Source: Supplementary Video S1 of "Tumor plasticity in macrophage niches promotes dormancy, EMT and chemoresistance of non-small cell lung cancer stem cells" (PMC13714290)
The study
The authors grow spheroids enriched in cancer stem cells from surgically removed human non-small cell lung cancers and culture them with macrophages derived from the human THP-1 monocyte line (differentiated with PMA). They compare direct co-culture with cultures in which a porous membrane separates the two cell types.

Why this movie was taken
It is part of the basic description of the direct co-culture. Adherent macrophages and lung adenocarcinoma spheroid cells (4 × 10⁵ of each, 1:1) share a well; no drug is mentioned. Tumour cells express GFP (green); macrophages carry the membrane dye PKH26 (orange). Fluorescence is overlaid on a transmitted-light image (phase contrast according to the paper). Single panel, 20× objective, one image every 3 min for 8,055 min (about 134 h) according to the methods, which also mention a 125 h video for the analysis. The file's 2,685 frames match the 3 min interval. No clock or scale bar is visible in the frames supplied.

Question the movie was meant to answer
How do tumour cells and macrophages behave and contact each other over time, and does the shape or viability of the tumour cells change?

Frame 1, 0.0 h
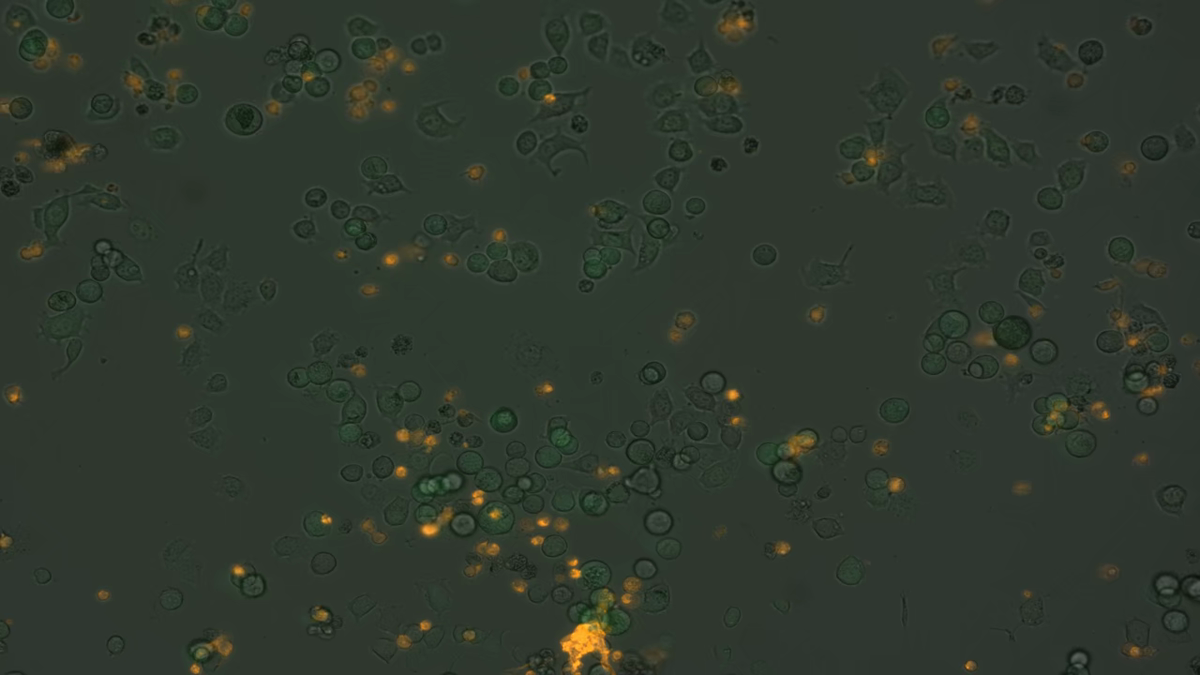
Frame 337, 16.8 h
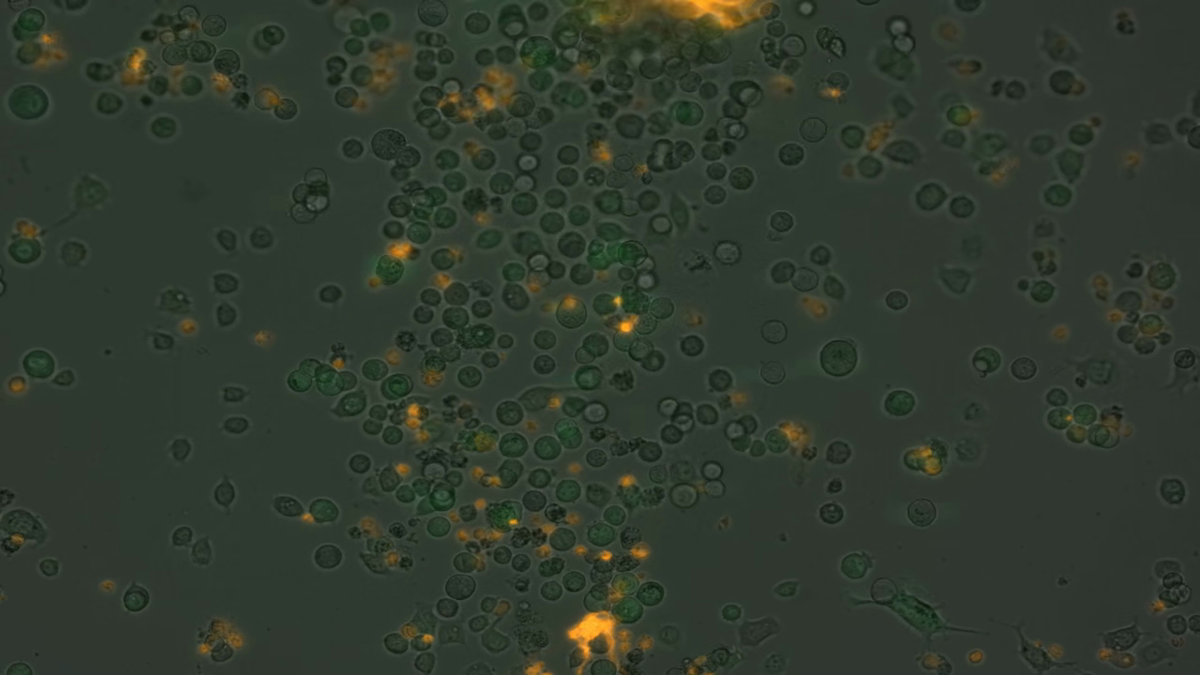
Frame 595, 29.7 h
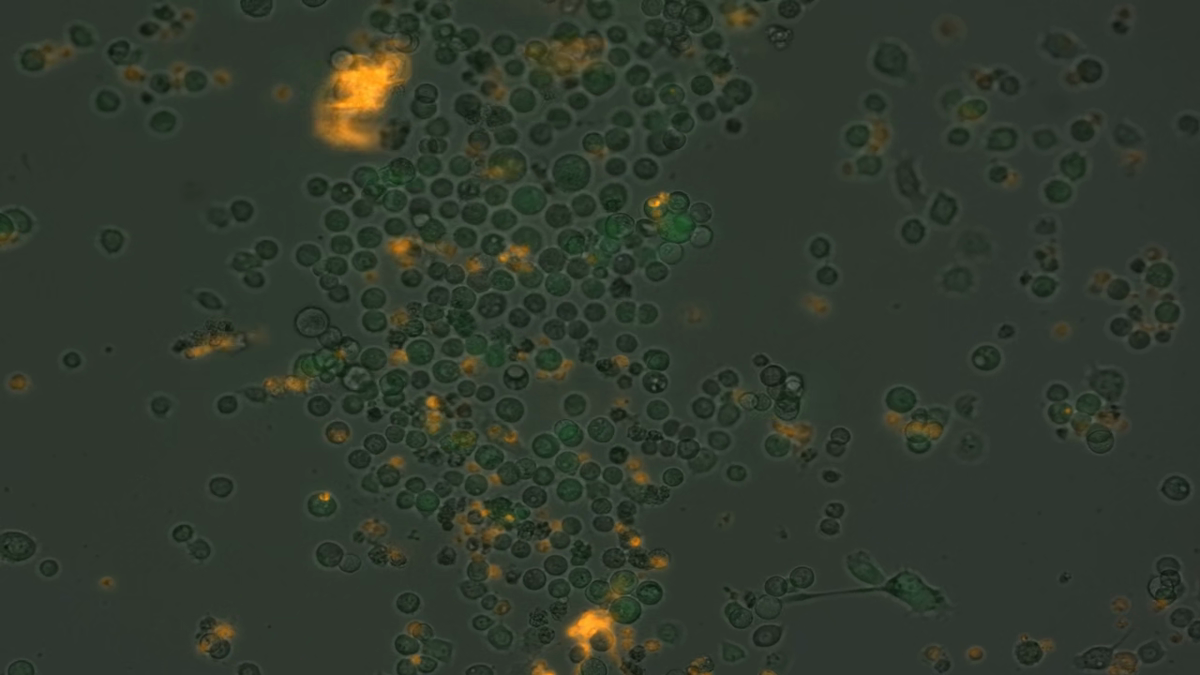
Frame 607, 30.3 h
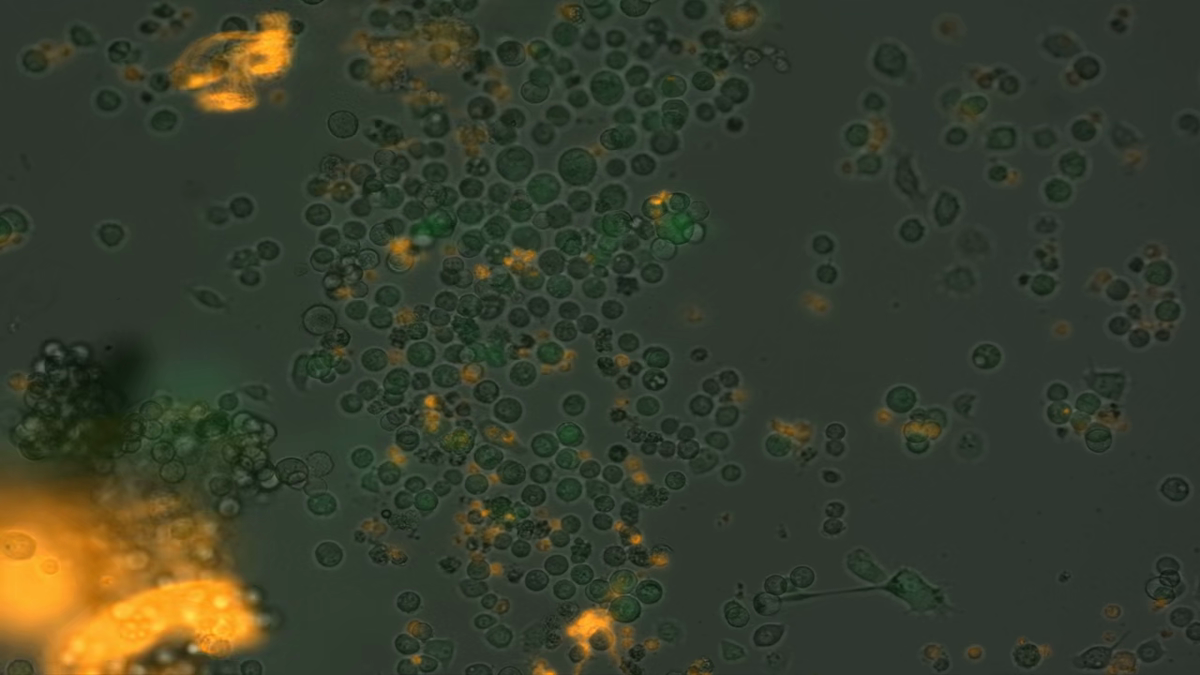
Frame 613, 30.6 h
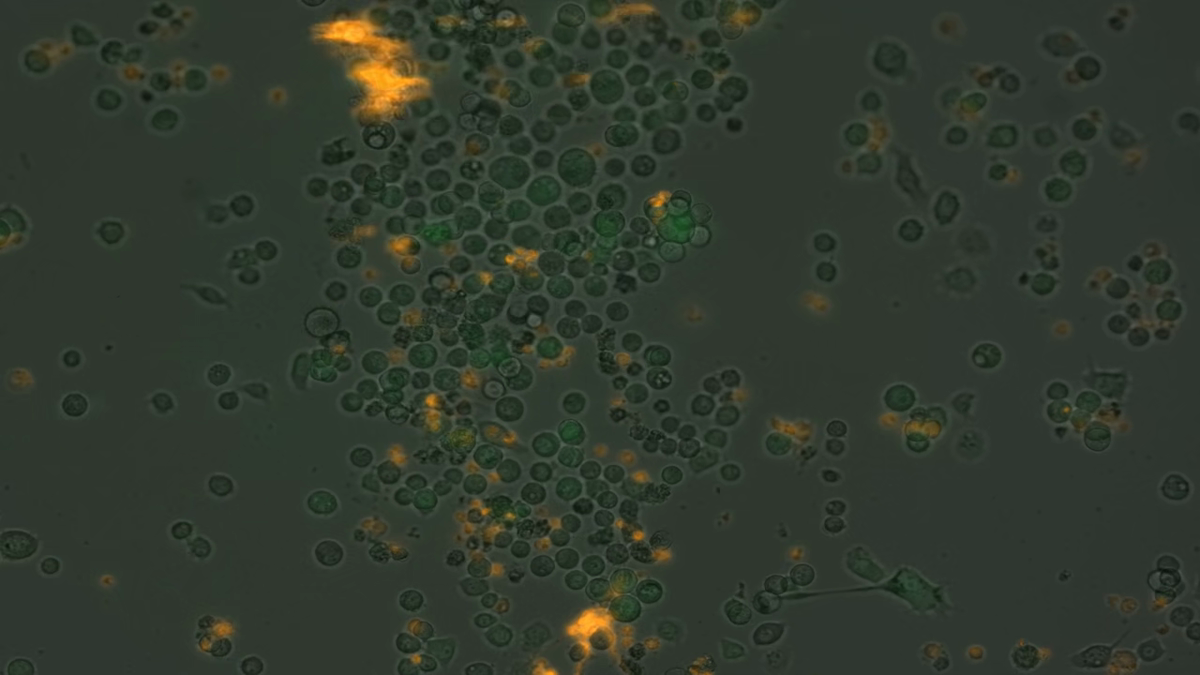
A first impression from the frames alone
One round tumour cell holds the same place for 134 h without visible division, spreading or death. A GFP-positive round cell occupies the same spot in nearly every sampled frame from 0.0 to 134.2 h. It carries a PKH26 spot for about 30 h, lies near the paths of several large aggregates and is buried under drifting cells around 131.5 h, yet it is round, GFP-positive and intact at the end. Proliferating lung cancer lines commonly divide within one to two days, so one cell unchanged for more than five days fits quiescence or arrest, which is of interest in a stem-cell-enriched culture. It is also a clean case of long survival after macrophage-label contact. Daughters washed away by flow between frames could hide a division.

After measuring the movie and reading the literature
One green tumour cell stays undivided throughout the movie
One green lung-tumour cell can be followed in place from the first to the last frame without dividing or dying, and so can a few of its green neighbours, which fits the growth arrest the paper already measured but does not show that the cell is quiescent or that macrophages caused it.

What cannot be tested comes first. There is no cell-cycle reporter, death dye, tumour-only movie or on-screen clock, so quiescence, viability, macrophage dependence and the stated 134 h are not measured here.

The observation holds for the one cell claimed. I viewed every decoded frame at its position. After drift correction against fixed debris its GFP centre stays within about 10 px. Texture linking succeeds in 484 of 536 steps with median correlation 0.96, against 0.30-0.55 for another round GFP cell; the last occlusion is bridged less firmly, at 0.75. The aggregate hides it in frame 2366, and drifting cells partly cover it near 2621-2661, after which it reappears with the same outline and side processes.

It does not divide. The same inspection does find two divisions elsewhere, at frames 406-456 and 526-536. Both cells lack GFP, so they prove that division is visible, not that tumour cells divide.

I then took the 24 brightest early GFP objects outside the dense band, without regard to fate. Three, including this cell, remain in place to the end, and one more lasts to about frame 2481 before it is lost. About 20 move, detach or become crowded. I saw no clear division, but the sampling cannot exclude one in those that leave. Denser looks at five showed none, though one of the long-lasting cells spreads and rounds up again. So the cell is not unique, and no rate can be given.

'Unchanged' is wrong. The PKH26 spot travels about three quarters of the way round the cell before vanishing between 596 and 601. Area rises about 22%, and green signal nearly doubles while two neighbours show no such rise. Blebs appear. These changes suggest a living cell, but they fit senescence or growth without division as well as quiescence.

The clock is uncertain because only one image in six is distinct. Rounding to cleavage takes about eight distinct images and furrowing one or two. At 3 min each that is too fast for human cells, so a slower cadence such as 18 min fits better. This is inference from two divisions.

The paper already reports arrest in direct co-culture (Fig. S3), although most cells stay Ki67-positive at lower intensity (Fig. S1). In an untreated breast cancer line, 39 of 4,000 initial cells survived 72 h undivided, so macrophages are not needed for such a cell.

Verdict: observation confirmed for one cell, quiescence only partly supported, cause untested, and little that is new. A full GFP-specific division count with tumour-only wells would be the useful next step.

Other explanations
(1) Look-alike replacement during an occlusion: ~3%; short occlusions, texture linking. (2) Missed division with a daughter washed away: ~3%; no rounding-furrow sequence, no fall in area or GFP. (3) Senescent, damaged or light-arrested cell: ~25%; supported by ~22% area growth, rising GFP and blebs; not separable here from quiescence. (4) Slow or spontaneously quiescent cell independent of macrophages: ~20%; 39 of 4,000 untreated MDA-MB-468 initial cells survived 72 h undivided. (5) True duration much shorter than 134 h: ~15-20%; pace of 2 divisions argues against 3 min per distinct image. (6) Dead but intact: ~5%; it grows and its interior changes. Judgements; they overlap.

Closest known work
Nearest: PMC13714290 (source, opened): arrest of the same co-culture at population level. What is left as new is only the fate of one cell (and 3 of 24 early GFP objects) through the movie. PMC13624361 (passages read): 72-h tracking of untreated MDA-MB-468, 39 of 4,000 initial cells survived undivided; same kind of observation, no macrophages, other cancer. PMC8703172 (passages read): live reporters of spontaneous quiescence in prostate cancer cells; has the reporter missing here. PMC8811052 (passages read): macrophages of the primary tumour induce a dormancy programme in disseminated breast tumour cells in mice. PMC12132365 (abstract opening only): time-lapse with sequencing to separate quiescence from senescence.

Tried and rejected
Template tracking of the target locked on to the moving PKH26 spot. Global phase-correlation drift failed by script error; a debris landmark was used. A suspected division of a vacuolated GFP cell at 931-1026 was another cell drifting on to it, and a doublet at about (826,250) was two cells moving together. A division rate for GFP-positive cells was attempted with an unselected cohort of 24, but ~20 are censored and sampling is coarse, so no rate is claimed.

